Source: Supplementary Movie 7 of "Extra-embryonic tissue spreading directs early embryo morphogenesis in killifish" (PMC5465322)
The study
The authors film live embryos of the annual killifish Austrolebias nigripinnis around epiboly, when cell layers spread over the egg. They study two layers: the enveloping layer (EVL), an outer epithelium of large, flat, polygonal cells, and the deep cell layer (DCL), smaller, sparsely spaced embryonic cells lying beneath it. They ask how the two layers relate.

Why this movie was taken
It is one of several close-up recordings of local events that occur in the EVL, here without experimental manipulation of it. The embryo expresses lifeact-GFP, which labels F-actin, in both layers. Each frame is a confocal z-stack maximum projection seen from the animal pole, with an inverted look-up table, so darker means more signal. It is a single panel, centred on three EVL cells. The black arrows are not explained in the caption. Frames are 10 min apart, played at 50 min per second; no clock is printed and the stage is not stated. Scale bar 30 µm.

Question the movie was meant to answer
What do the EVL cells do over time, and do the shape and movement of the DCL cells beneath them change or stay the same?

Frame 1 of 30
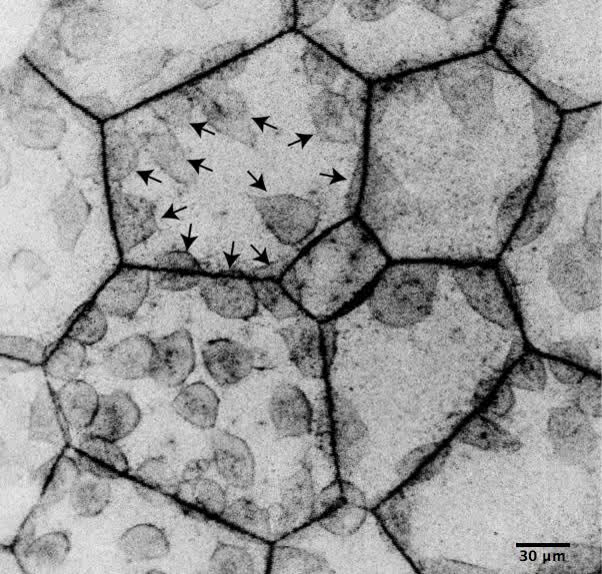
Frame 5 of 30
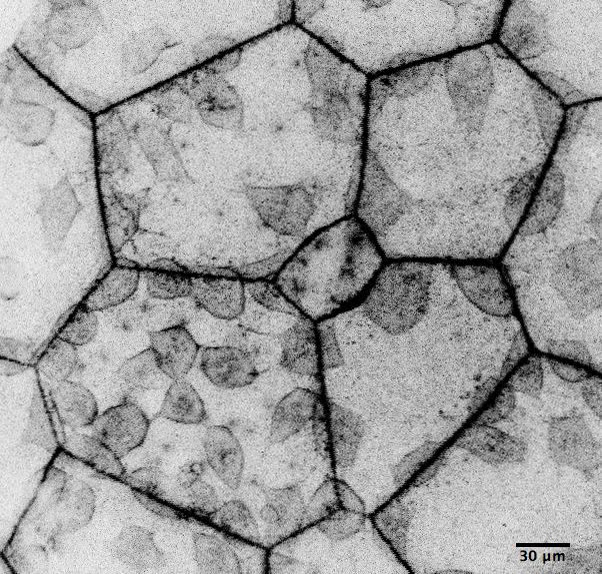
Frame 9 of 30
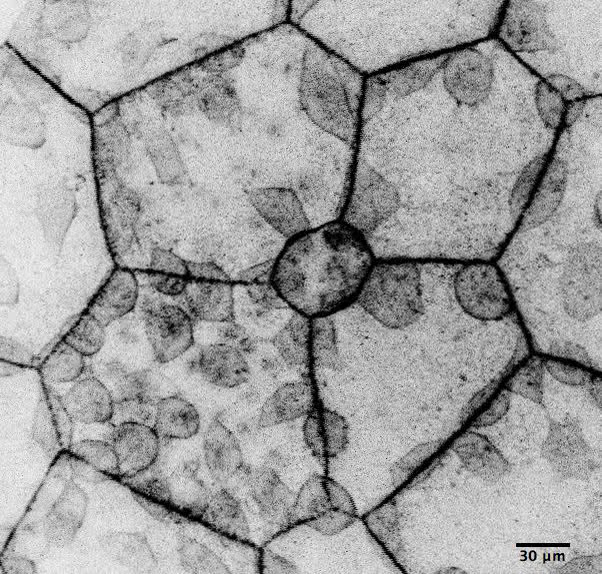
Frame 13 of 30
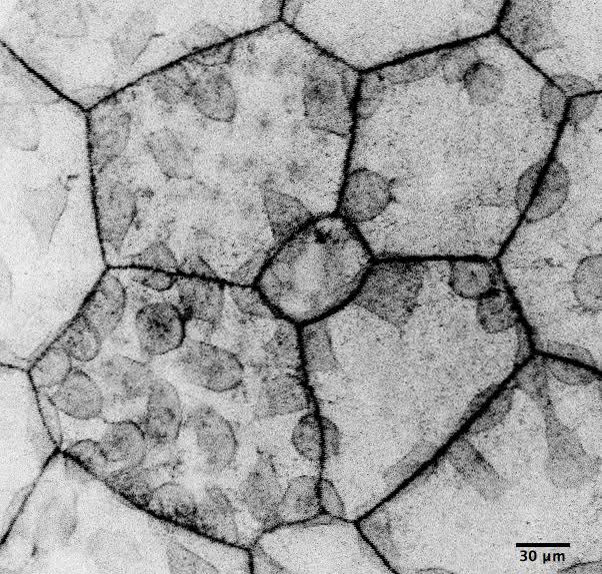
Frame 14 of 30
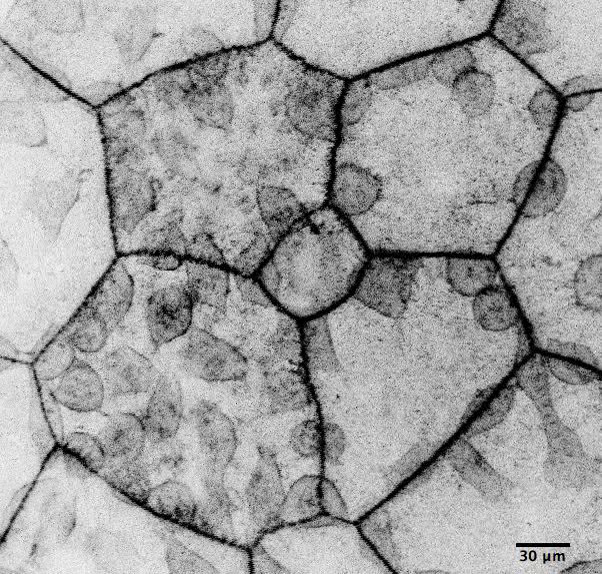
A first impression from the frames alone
Fuzzy F-actin spots and patches mark cells before they pulse and are gone afterwards. Seen: star-like F-actin spots dot the crowded cell in the early frames and the large cell up to about frame 16, and the small cell has coarse patches. After each cell's pulse its surface becomes smooth: the small cell by about frame 15-18, the crowded cell by about frame 15, the large cell by about frame 24. The two right-hand cells that do not pulse have a fine grain and no comparable spots. Inference: the spots may be actomyosin asters or nodes that store contractile cortex, and the pulse may spend or disassemble them, so the cortex would have a pre-pulse and a post-pulse state. The notes describe F-actin rising and falling but not this change in texture.

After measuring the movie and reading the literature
Actin spots fade after failed cell divisions
In one killifish embryo, three of three large surface cells that briefly squeezed, which the authors attribute to failed cell division, carried blurry actin spots before and during the squeeze and lost most of them afterwards, while two of two measured neighbours that did not squeeze showed no such loss.

Cause, myosin, nuclei and depth are untested: the movie has one label and is a maximum projection, and no second embryo was available. What can be said concerns three contracting cells and two controls in one recording.

Three adjoining cells of the enveloping layer contract in turn: small at frames 5-8, crowded at 8-11, large at 13-16, losing 24, 15 and 28% of their area. The authors attribute this to failed cytokinesis. The first reader saw F-actin spots that precede each pulse and are gone afterwards.

The loss is real in three of three contracting cells. At a detection threshold that brings the two controls to 0-0.37 spots per 1000 µm2, the large cell falls from 1.89 in contraction to 0.40, the crowded cell from 1.52 before it to 0.26, and the small cell from 3.18 to 0.57. The controls show no such fall. At lower thresholds the large cell and the controls overlap, though each contracting cell still declines.

Two parts of the claim are weaker. A build-up before the pulse is seen in one of three cells, the large one (0.62, 0.91, 1.25); the other two are spotted when filming starts. And the idea that the pulse spends the spots is not supported in the large cell, whose density stays high in re-expansion (1.70). It is not excluded in the crowded cell, which declines from its pulse on. Compaction and the small area sampled during contraction leave the moment of contraction itself uncertain.

The change belongs to each cell. Across the shared border, between frames 11 and 16, signal rises from 86 to 116 on the large cell's side and falls from 133 to 92 on the crowded cell's side. A focus shift, bleaching or a common layer beneath would not do that. Against a strict link with contraction, the upper-right cell gains a few spots late in the movie yet never contracts in 69 frames of Movie 8, which is the same recording.

The likeliest reading is remodelling of the cell's actin around an attempted division. Zebrafish periderm breaks its microridges into sparse foci before cytokinesis and restores them after (PMC4309568). What is left as new is the failed-division setting, the larger fuzzy spots, and their disappearance without return by the last frame. The passages and figures I looked at do not report this; Supplementary Fig. 7 shows actin dots in fixed cells without obvious matching myosin. Independent replication is 0 of 5 movies.

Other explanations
1. Contractile store spent by the pulse (first reader). For: C falls from the pulse on (1.52, 1.15, 0.94) and S dips. Against: L density is higher in contraction (1.89) and re-expansion (1.70) than just before (1.25), at threshold 16. Not closed: shrinkage by about a quarter would raise density about 1.3-fold by itself, and only 27% of L is sampled then; at threshold 12 (1.91, 2.08, 2.42) the contraction value is below the roughly 2.5 expected from compaction, within counting error (22 spots). The re-expansion value makes lasting consumption in L unlikely. About 12%.
2. Foci are products of contraction or RhoA activity. For: L contrast peaks with contraction; RhoA cells in Fig. 8a have dark clumps. Against: L spots exceed controls by f6-9, before area loss at f14; C and S are spotted before theirs. Overlaps with the main explanation. About 15%.
3. Centrosome- or nucleus-associated actin in multinucleate cells: not excluded, no nuclear label. About 12%.
4. Deep-cell, yolk, focus, compaction or bleaching effect: opposite border changes and steady UR/LR argue against it; deep-cell edges do add to C. About 6%.

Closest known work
PMC4309568 (passages opened), zebrafish periderm at 30 hpf: microridges shorten to sparse small actin foci before cytokinesis, become near-homogeneous just before the furrow, reappear as dots during furrowing and reform afterwards. Same: superficial fish epithelium, actin foci around cytokinesis. Different, and what is left as new: killifish EVL cells whose division fails, fuzzy spots of about 4 µm that stay through a whole-cell contraction and then go, with no return by frame 30. Abstracts only: PMC6171965 (model of punctuated contractions forming and dissolving asters); PMC9206115 (Rho/F-actin waves accompanying cytokinesis in frog and starfish); PMC8034978 (cytokinesis defects in zebrafish EVL lacking Rab25). Source: PMC5465322.

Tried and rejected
Low-threshold detectors gave as many hits in UR as in L. A check printed nothing. First Movie 8 registration was poor (0.56), redone at 0.99. Fine-grain noise varies in all cells, not used. Persistence dropped as evidence because controls also persist. The single Movie 6 aster is not counted as a repeat. Claim that the texture forecasts the next cell to contract withdrawn: only L's build-up was seen.

